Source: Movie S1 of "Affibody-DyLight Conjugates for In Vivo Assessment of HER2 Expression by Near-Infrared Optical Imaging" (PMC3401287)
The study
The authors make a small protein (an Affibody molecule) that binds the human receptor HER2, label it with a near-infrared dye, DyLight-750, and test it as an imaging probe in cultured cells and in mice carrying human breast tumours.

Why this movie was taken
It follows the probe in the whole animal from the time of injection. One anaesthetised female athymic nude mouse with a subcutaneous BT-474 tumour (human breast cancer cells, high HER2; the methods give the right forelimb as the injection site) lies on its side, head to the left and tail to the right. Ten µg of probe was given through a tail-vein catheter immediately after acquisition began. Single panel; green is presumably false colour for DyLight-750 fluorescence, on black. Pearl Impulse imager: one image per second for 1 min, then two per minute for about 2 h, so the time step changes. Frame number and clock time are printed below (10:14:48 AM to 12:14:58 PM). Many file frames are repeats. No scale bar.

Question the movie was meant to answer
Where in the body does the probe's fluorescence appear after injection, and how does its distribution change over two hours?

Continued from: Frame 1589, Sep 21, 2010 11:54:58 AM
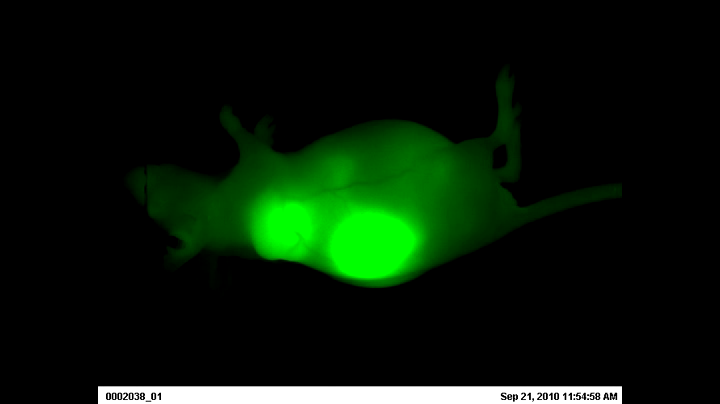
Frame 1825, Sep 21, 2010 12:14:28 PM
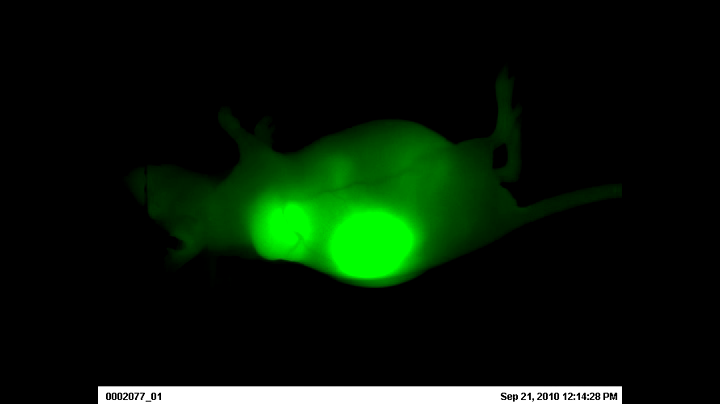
By two hours the mouse is in a slow, late washout in which the tumour and kidney dominate what remains of the probe. The tumour's saturated core shrinks by about another seventh, and a narrow dark notch opens at its belly-side margin, faint by about 12:04 and clear by 12:14. This is probably another superficial vessel, hidden until the labelled tissue beneath it fell below saturation, so it supports real signal loss there, though not new vessel growth. Unbound probe is probably draining, perhaps with some leaving HER2, while the bright core fits continued receptor capture. Without a blocked or HER2-negative control, specificity remains inferred.

The kidney's core hardly changes, consistent with tubule cells holding probe or its fragments; saturation still hides the true loss.

The head, limbs and tail lose roughly another sixth, so peripheral clearance has not ended. In contrast, the belly in front of the groin rises slightly, by about 4 to 8%, while its surroundings fall. Dye-bearing material entering or moving through the gut could do this, as could urine in a deep bladder or a small change in posture. The patch behind the forelimb, possibly liver, persists, and no bladder outline has become identifiable.

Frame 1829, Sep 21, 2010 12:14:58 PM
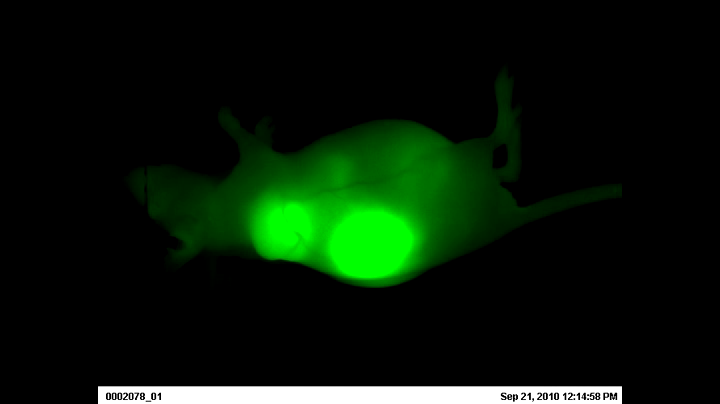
The mouse does not visibly change over these last 30 seconds: the tumour, kidney, flank vein and the patch behind the forelimb keep the same outlines and brightness, and any difference is within frame-to-frame flicker. That fits a late washout working over tens of minutes, in contrast to the seconds-long vascular delivery at the start.

The animal therefore ends with probe concentrated in two places, probably by different mechanisms. Kidney tubule cells most likely hold filtered probe or its dye-bearing fragments, while tumour cells probably hold it through HER2, since the tumour stays bright long after the limbs, head and belly have dimmed. The tumour's slow loss suggests that this capture is partly reversible or that some probe was never bound. Saturation prevents comparing the amounts in the two, and without a blocked or HER2-negative control the movie shows tumour retention, not receptor specificity.

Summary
The mouse's circulation delivers a small protein, its kidneys extract it, and its tumour competes to keep it. Before injection (10:14:48) the animal shows only faint abdominal signal, probably autofluorescence. Probe fills the tail vein at 10:14:51, reaches the chest by 10:14:53 and the head and forepaw by 10:14:55, consistent with passage through heart and lungs. It probably arrived in several pushes. Superficial veins stay dark at first and fill with returning probe only between about 10:15:06 and 10:15:20.

A kidney focus is distinct by 10:14:58 and has a saturated core by 10:15:28. The core widens until about 10:25 while the visceral band beside it falls from about 10:18, suggesting filtration followed by tubular uptake. The presumed tumour behind the shoulder emerges around 10:16 and saturates mostly by 10:28.

From about 10:25 the head and limbs also begin to dim while kidney and tumour stay bright. This is consistent with unbound probe washing out and HER2 holding probe in the tumour. After about 11:15 the tumour's saturated area slowly shrinks, suggesting partial loss. By 12:14:58 kidney and tumour dominate.

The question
The movie answers the question clearly for location and sequence, but only partly for amounts and mechanism. Fluorescence appears in the tail vein (10:14:51), then across the body (10:14:56), then distinctly in the kidney (10:14:58, strong by 10:16:12). The tumour region follows more slowly, from a diffuse glow at 10:16:12 to saturation mostly by 10:28. Frames at 10:56:11 and 12:14:58 show both sites retained as other tissues fade.

Saturation prevents comparing kidney with tumour or measuring their kinetics. Organ identities are inferred from position through skin. Without a blocked or HER2-negative control, HER2 binding is supported by retention but not proven.

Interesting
A vessel over the tumour reverses contrast twice. It is darker than its surroundings at 10:14:59, about 12% brighter from 10:15:12, and dark again near 10:21. The flank vein starts dark, vanishes by about 10:15:20 and returns from about 10:17:42. Blood that carries less probe than the tissue probably absorbs its light, first before labelled blood returns and later after plasma has cleared. I am fairly confident of this mechanism, and less sure that the later dark line is exactly the same vessel. Serial blood sampling with a vascular co-label would test both.

The kidney stays bright, yet no bladder outline becomes identifiable. Tubule cells in other studies reabsorb nearly all filtered Affibody (PMC9146794), but depth could hide the bladder, or dye-bearing fragments could leave unseen. Part of the belly even brightens slightly after about 11:55 while the rest of the body fades, which might be dye in gut or urine. My confidence in reabsorption is moderate, in the belly reading low. Urine and faeces assays, kidney sections and megalin inhibition would test them.

A groin patch peaks near 10:25 but nearly blends in by 12:14:58. It could be an inguinal lymph node or mammary fat taking up probe transiently, or just thinner overlying tissue. My confidence is low. Dissection and ex vivo imaging at 10 minutes and 2 hours, with a non-binding Affibody control, would distinguish these.

